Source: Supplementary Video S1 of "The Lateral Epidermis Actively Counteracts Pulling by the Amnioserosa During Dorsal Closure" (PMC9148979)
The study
The authors examine the mechanics of two neighbouring epithelia in Drosophila embryos, the squamous amnioserosa on the dorsal side and the columnar lateral epidermis flanking it on left and right, using live imaging, laser cuts and light- or gene-induced cell contraction.

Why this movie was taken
It is part of the basic description of unperturbed embryos. The embryo expresses E-Cadherin-GFP (shown in grey), which outlines the cells. It is viewed from the dorsal side on a spinning disc microscope; z-sections were 0.5 µm apart and the stacks were analysed as maximum projections. Single panel. The printed clock runs from -20 to 115 min, about 5 min per frame; 0 min is what the authors define as the onset of dorsal closure. Scale bar 25 µm.

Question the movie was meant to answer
How do the positions and shapes of the cells in the two tissues behave over this period?

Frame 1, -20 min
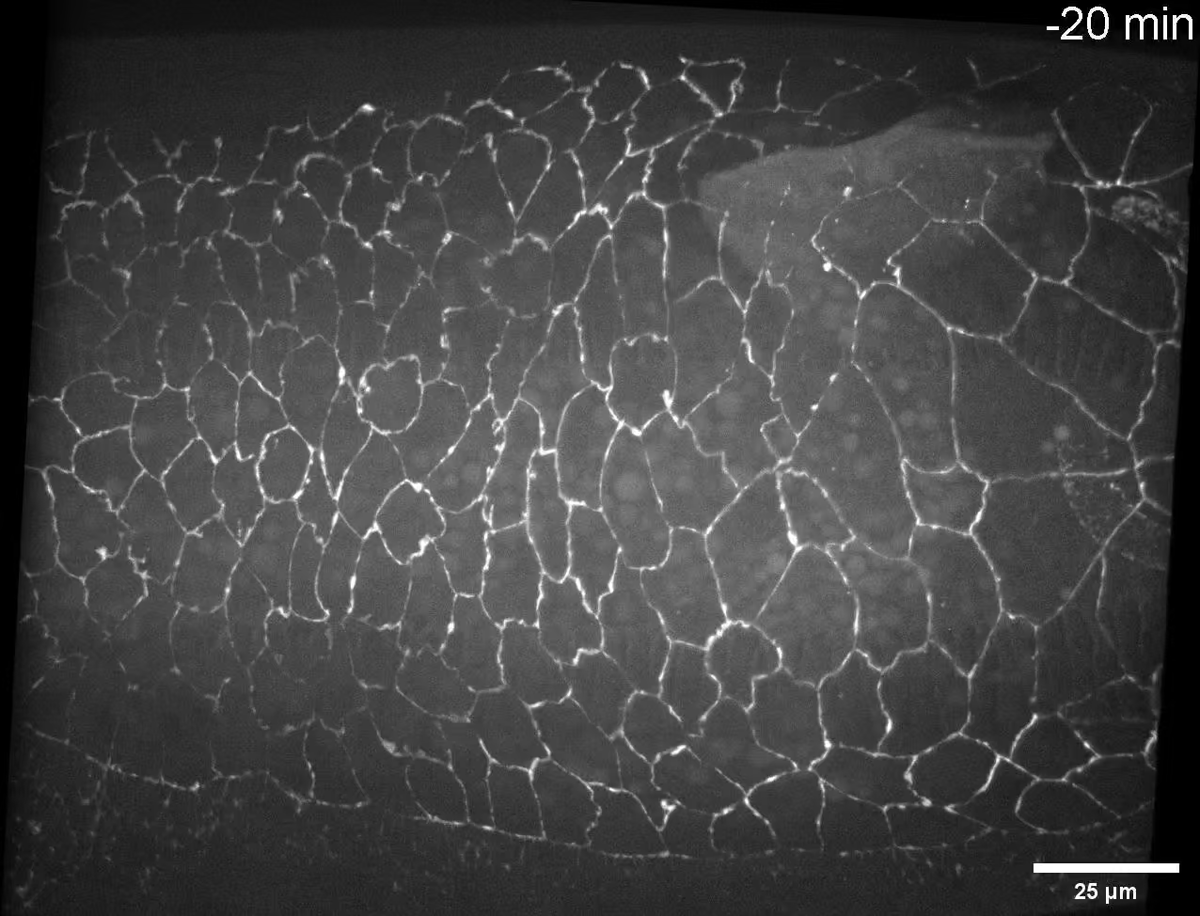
The amnioserosa, a single sheet of large, flat cells, still covers the embryo's whole dorsal opening, and the closing phase has not begun by the authors' clock. E-Cadherin-GFP marks the adherens junctions that hold these cells together and pass force between them. Below them lies the yolk, probably the source of the faint round bodies seen through the cells. On each flank the sheet joins the columnar lateral epidermis. One such border shows as a nearly continuous junction line, with epidermis beyond it reduced to dim specks, probably because the embryo curves away; the opposite border is not clearly in view.

In dorsal closure generally, amnioserosa cells pulse, shrink apically and ingress through actomyosin contraction, while an actin cable at the epidermal edge and later zippering help draw the flanks together. Here, with nothing perturbed, the question is how cell shape and position in both tissues change as closure starts.

At -20 min the amnioserosa is heterogeneous: cells about 10 µm across crowd one end, while at the other they span 25 µm or more. Many junctions are wavy, others straight, suggesting uneven tension, though one frame cannot measure it. A few small, rounded cells sit among larger neighbours; they may be contracting, which later frames can test.

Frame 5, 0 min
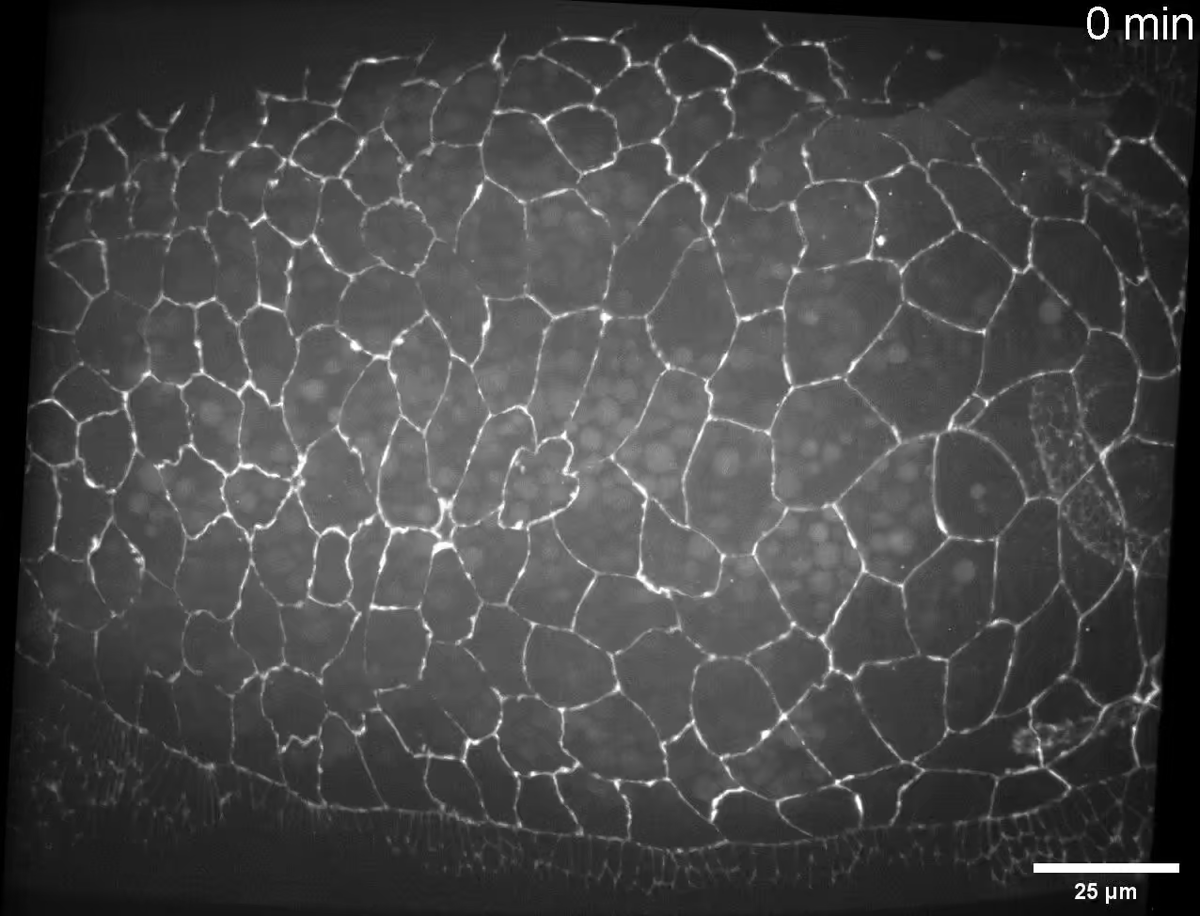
The amnioserosa settles into a smoother, more evenly tiled sheet as it reaches closure onset. Many wavy junctions have given way to straight edges meeting at clear corners, and cells in the crowded central region are now generally broader. The change builds gradually from about -10 min. Probably the sheet is taking up slack and coming under more uniform tension, through cortical actomyosin, stretch from neighbouring tissue, or removal of excess junction. Embryo shape or tilt may also add to the apparent widening.

Some cells remain irregular: one lobed cell persists mid-sheet, and a cell only a few micrometres across now sits among large ones, a candidate for ingression. Whether the earlier small, rounded cells were contracting stays open, because 5 min sampling is too slow to follow pulses reliably.

On the visible flank, epidermal cells now appear as narrow profiles elongated toward the amnioserosa, perhaps partly because they have come into better view. Their border has barely advanced, so there is no clear net closure yet.

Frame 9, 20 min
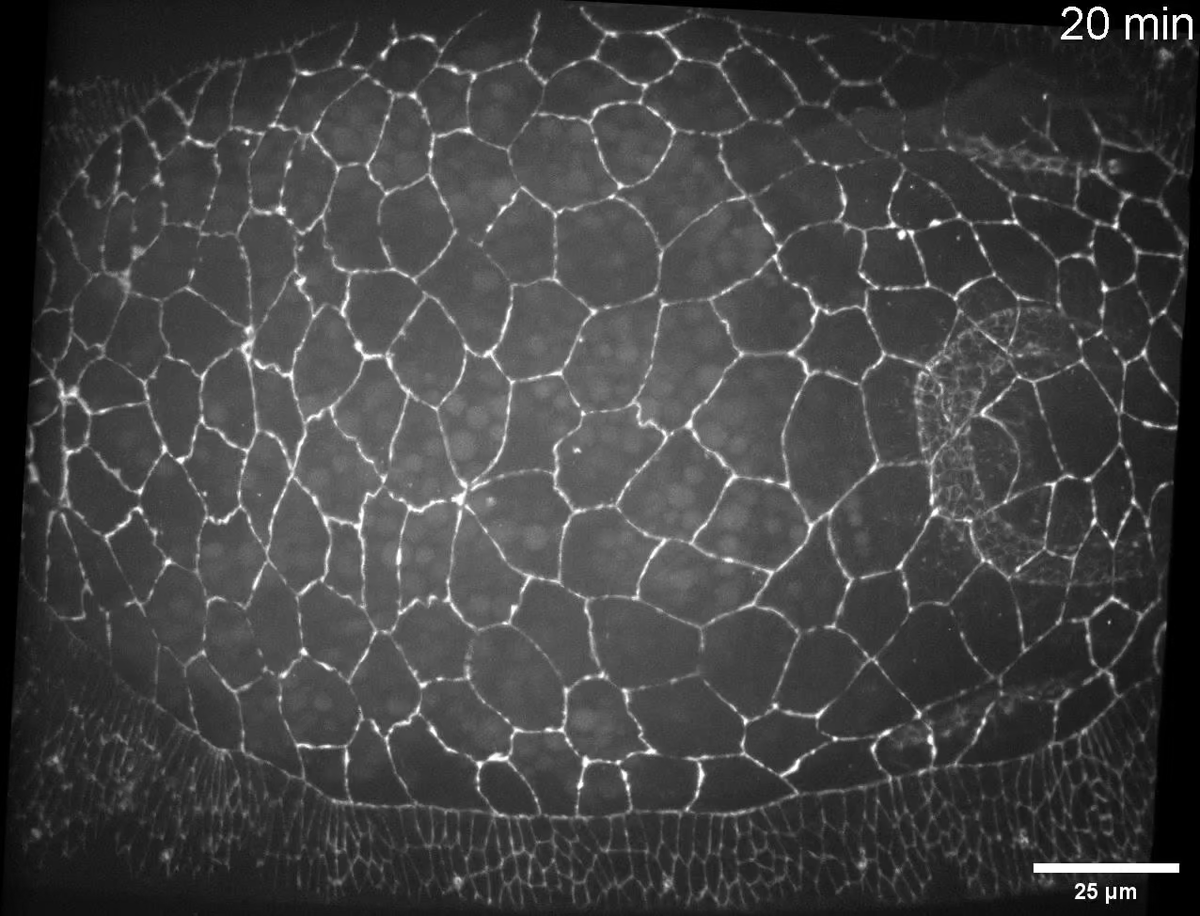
Dorsal closure is now visibly under way: the epidermal flank in view has moved toward the midline by roughly 5 µm at mid-length and more near the end with the largest amnioserosa cells, bowing the border into a smoother arc. Its cells stand packed side by side, elongated across the border, and the opposite epidermis is starting to appear at the corners of the opening. Slight embryo rolling may contribute to both.

Within the amnioserosa, a small star-shaped cell with strong E-Cadherin outlines at 0 min shrinks to a point where several junctions converge, probably by apical constriction and ingression. The mid-sheet cell I called persistently lobed instead appears to round out within 5 min, so its shape was probably a reversible contraction. Most cells remain large, without obvious sheet-wide shrinkage.

A fine-meshed, curved tissue spreads into view beneath that same end, probably a gut primordium moving under the amnioserosa or nearer the imaged depth.

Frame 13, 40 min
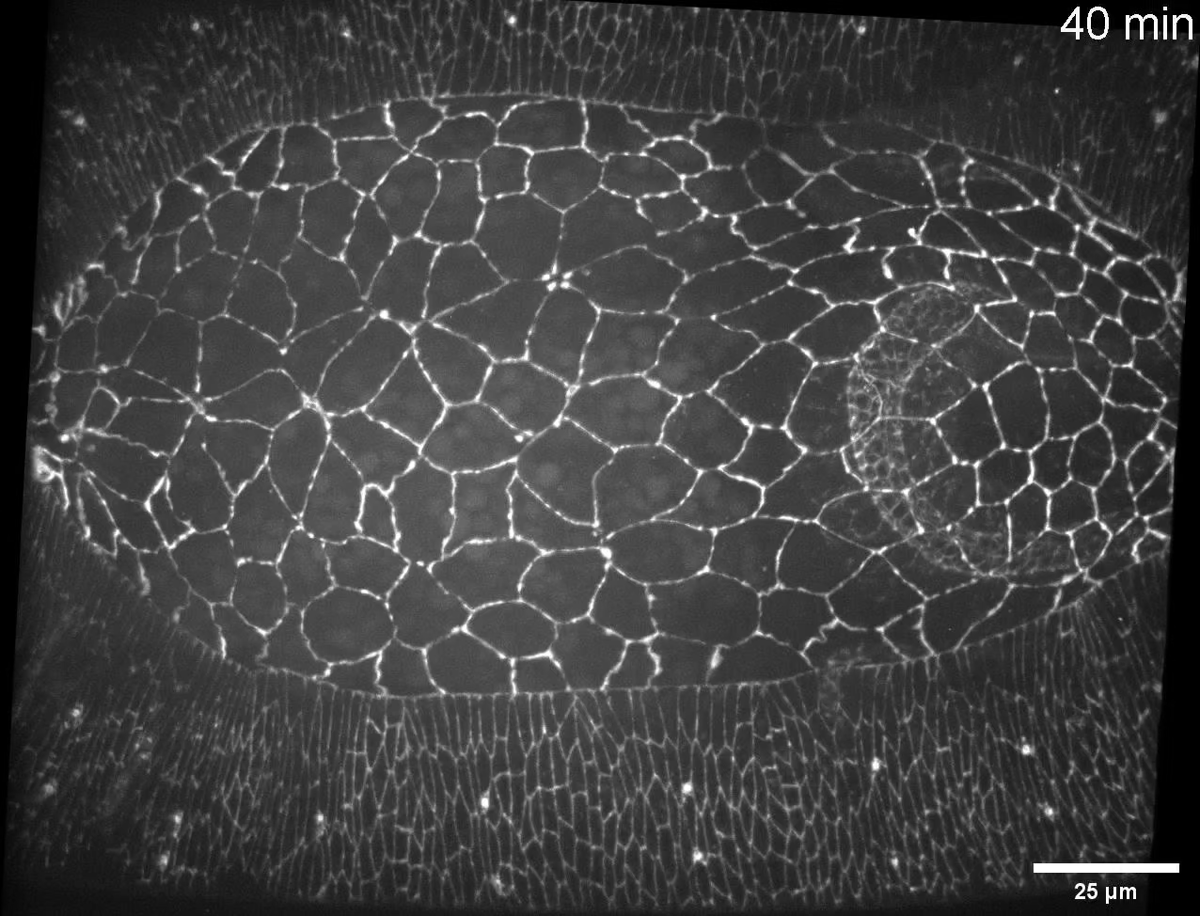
Closure now proceeds from both sides and speeds up: the epidermis in view earlier advances about 20 µm, against roughly 5 µm in the previous 20 min, and the opposite epidermis comes fully into view and moves inward too. Movement on both flanks rules out rolling as the main cause. The leading epidermal cells are long and narrow toward the midline, with a smooth shared edge, as expected if they are being stretched while a cable, not labelled here, keeps the edge even.

The opening narrows, and amnioserosa cells narrow with it: those in the middle shrink from about 19 to 14 µm across the embryo while lengthening from about 13 to 15 µm along it, so many now lie along its long axis. Whether the opening also shortens cannot be judged, because its ends are not both in view. A slit-like cell and a small triangular one close to bright junctional points, probably by ingression, but most narrowing appears to come from cells that stay in the sheet. At the end opposite the probable gut primordium, junctions crumple and brighten where the flanks converge, perhaps as a canthus forms.

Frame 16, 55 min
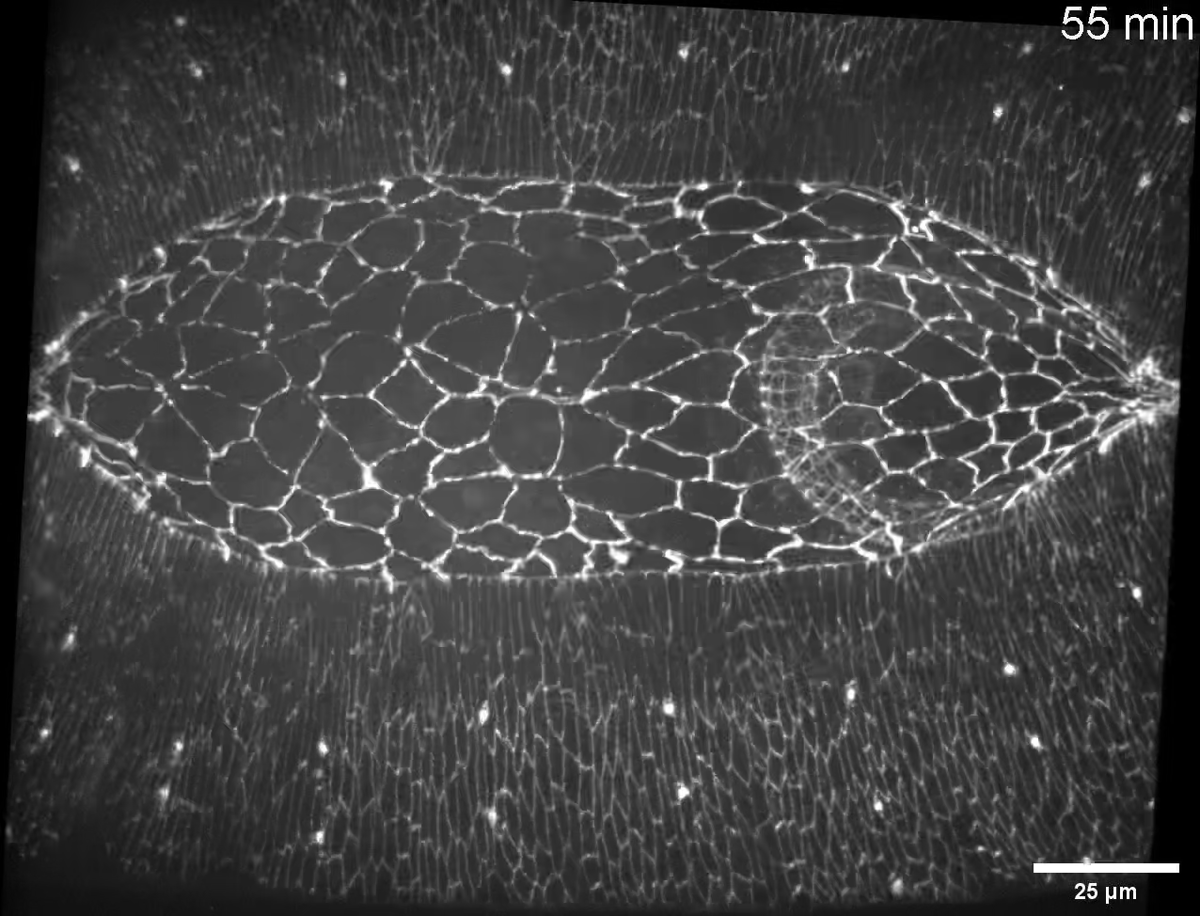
The embryo closes steadily and nearly symmetrically: the opening narrows at mid-length from about 100 to 70 µm, roughly 1 µm per minute on each side. It becomes eye-shaped as the flanks converge at both ends. The sharpest canthus is now at the end with the probable gut primordium, where junctions pile up brightly, although one frame of convergence does not prove zippering.

The epidermis both travels and stretches. Bright spots several cells behind its edge move dorsally by about 9 and 15 µm on the two flanks, while the edges advance about 14 and 20 µm, so the cells between must lengthen.

Amnioserosa cells lose width, most strongly beside the epidermis, where they lie flattened along the border with crumpled, brighter junctions; central cells stay larger. E-Cadherin probably concentrates as these junctions shorten. Contraction within the sheet and inward pressure from the advancing epidermis could both flatten marginal cells, and some may be starting to tuck beneath it.

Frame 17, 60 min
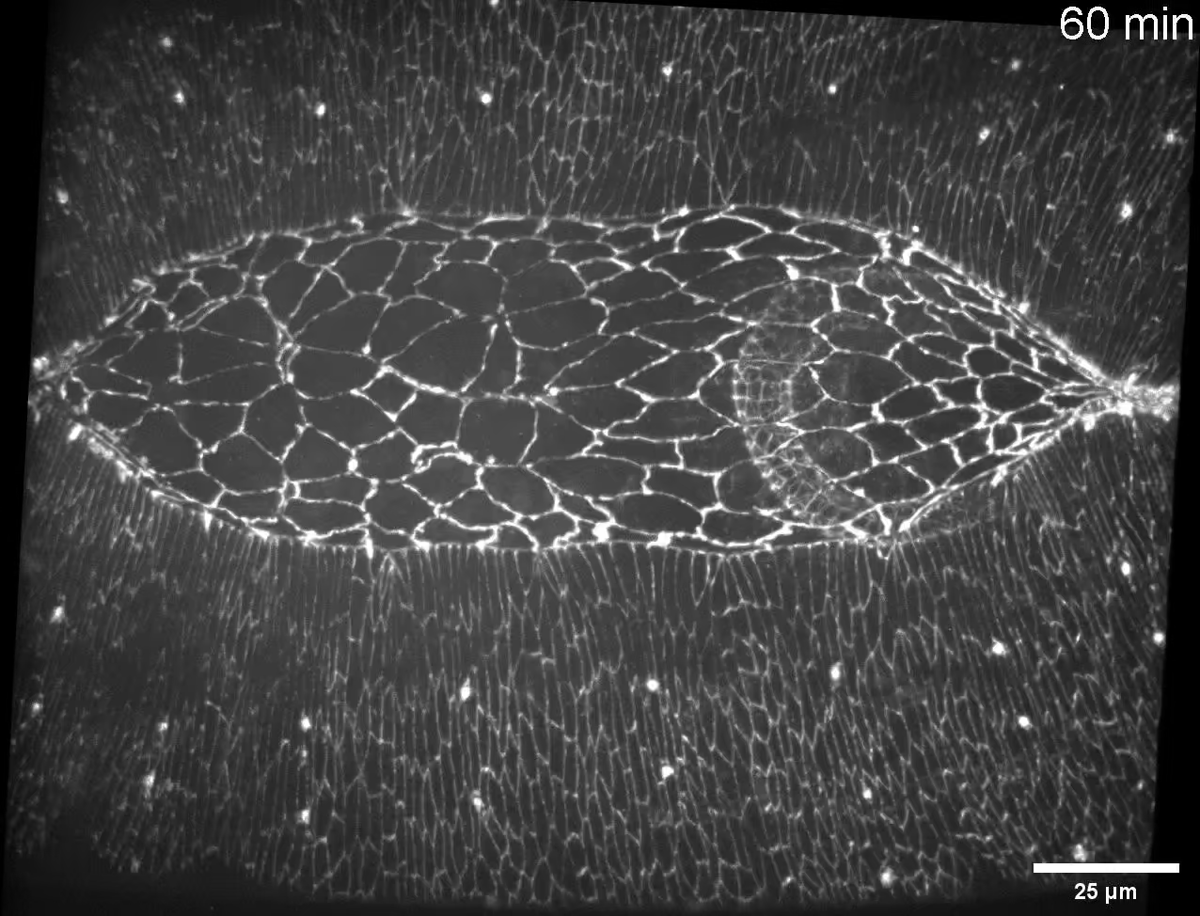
Zippering now probably joins cable tension and amnioserosa shrinkage in closing the embryo. At the canthus near the probable gut primordium, the meeting point moves inward by about 3 µm once overall embryo drift is discounted, and a bright seam lengthens behind it, giving firmer support than at 55 min. The opposite end also becomes more pointed.

At mid-length the opening narrows from about 69 to 57 µm, with both flanks advancing some 6 µm, so the pace holds or rises slightly. Bright spots within the epidermis again move dorsally by less, roughly 3 to 5 µm, which fits continued stretching of the cells between them and the edge.

The amnioserosa keeps losing width, and its cells flatten into thin strips beside the epidermis and near the seam. One central junction curls and brightens as the adjacent cell narrows, perhaps a contraction or the start of ingression. The gut primordium shifts about 2 µm relative to the overlying cells, so it probably moves independently.

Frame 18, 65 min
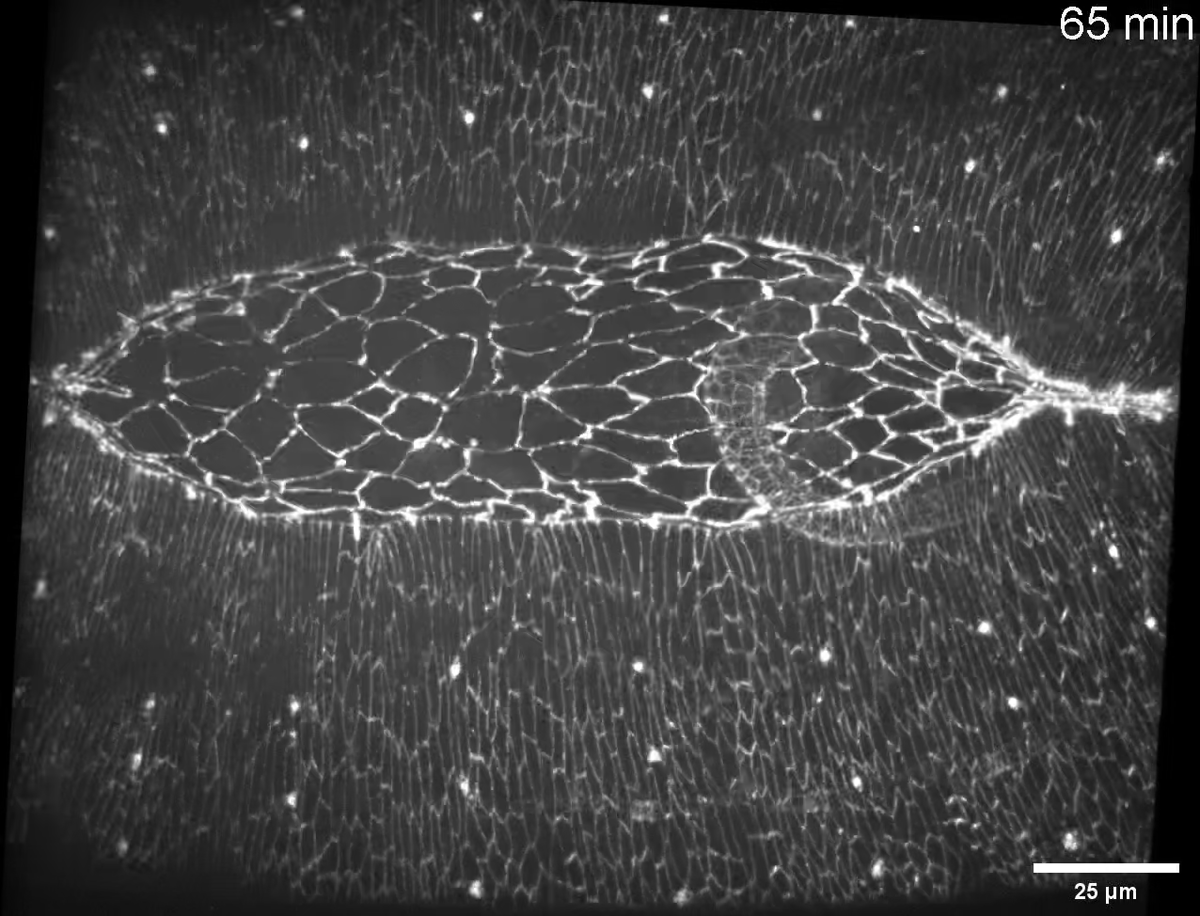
Zippering now clearly shortens the opening from its ends. At the canthus near the probable gut primordium, the meeting point advances by roughly 9 µm after allowing for embryo drift, against about 3 µm in the previous interval, leaving a longer bright seam where the flanks have met. The opposite canthus advances less, by perhaps 4 to 5 µm.

At mid-length the opening narrows from about 56 to 46 µm, so each flank keeps its pace of roughly 1 µm per minute. Bright spots in one flank move less than its edge, about 3 against 5 µm, fitting continued stretch; in the other they nearly match it, so there the epidermis now mostly travels.

Amnioserosa cells narrow further, and those nearest the advancing canthus are drawn out toward it. The curled central junction is gone: the thin cell it bordered has shrunk to a short row of beads, probably by ingression. A wedge-shaped cell nearby narrows but is still open, about 4 to 5 µm wide, while the junction on one of its sides turns crumpled and beaded. The epidermis now overlies part of the gut primordium, whose mesh shows through it.

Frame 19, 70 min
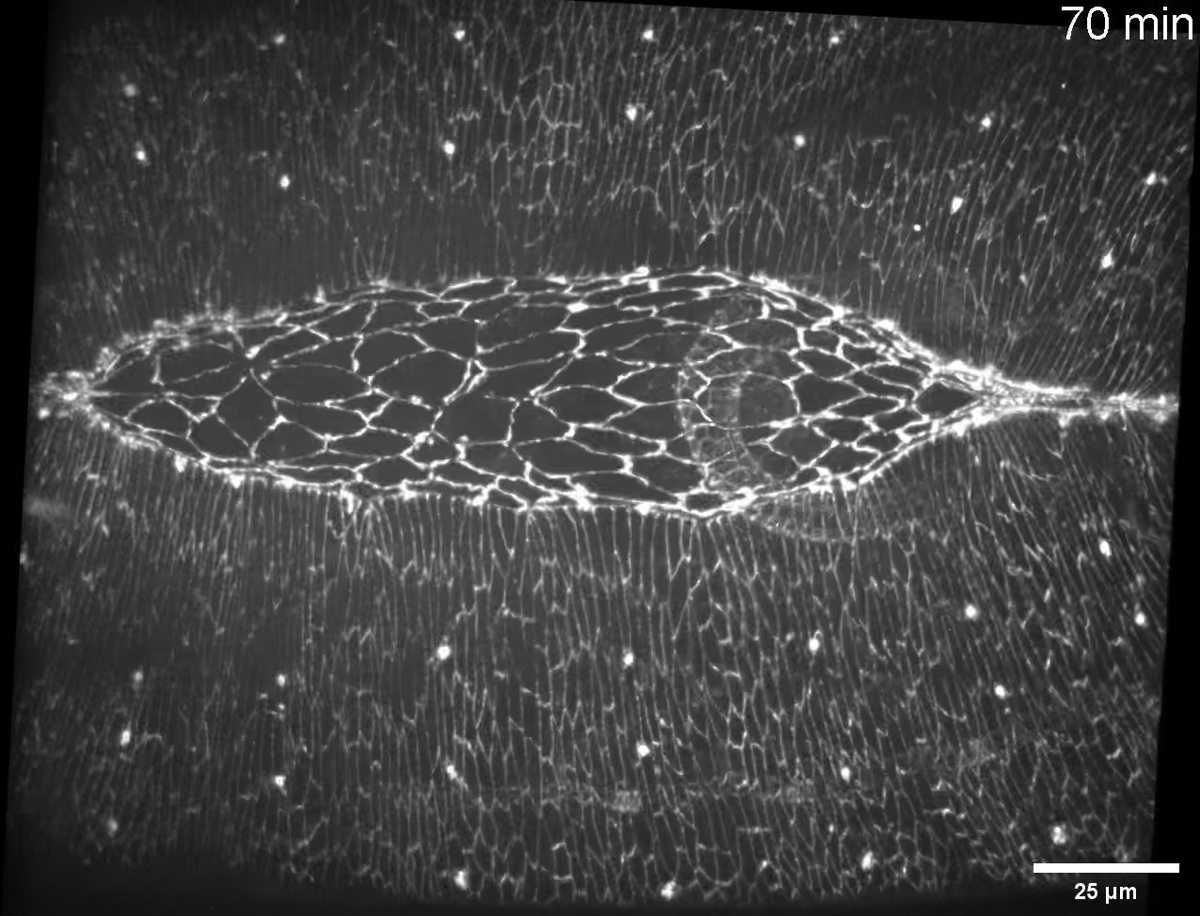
The embryo now closes unevenly along its length. Toward the end away from the gut primordium, the opening narrows fastest, from about 46 to 35 µm, while at mid-length it narrows from about 47 to 39 µm and over the primordium from about 49 to 42 µm. Bright epidermal spots beside the fast region move dorsally by about as much as the edges, so the epidermis there mostly travels as a sheet. Nearer mid-length some spots still lag slightly, leaving modest stretch.

Both canthi advance, each by roughly 5 to 6 µm after allowing for drift, so zippering continues and is now more even between the ends.

Amnioserosa cells become thinner and more aligned with the long axis. One marginal cell beside the primordium loses more than a third of its length, either by contracting or by tucking under the epidermis. The wedge-shaped central cell collapses to a sliver between two bright, nearly parallel junctions, and the thin cell reduced to beads at 65 min has not reopened; both fit ingression. The primordium slides about 3 µm toward the opposite end relative to overlying cells, supporting independent movement.

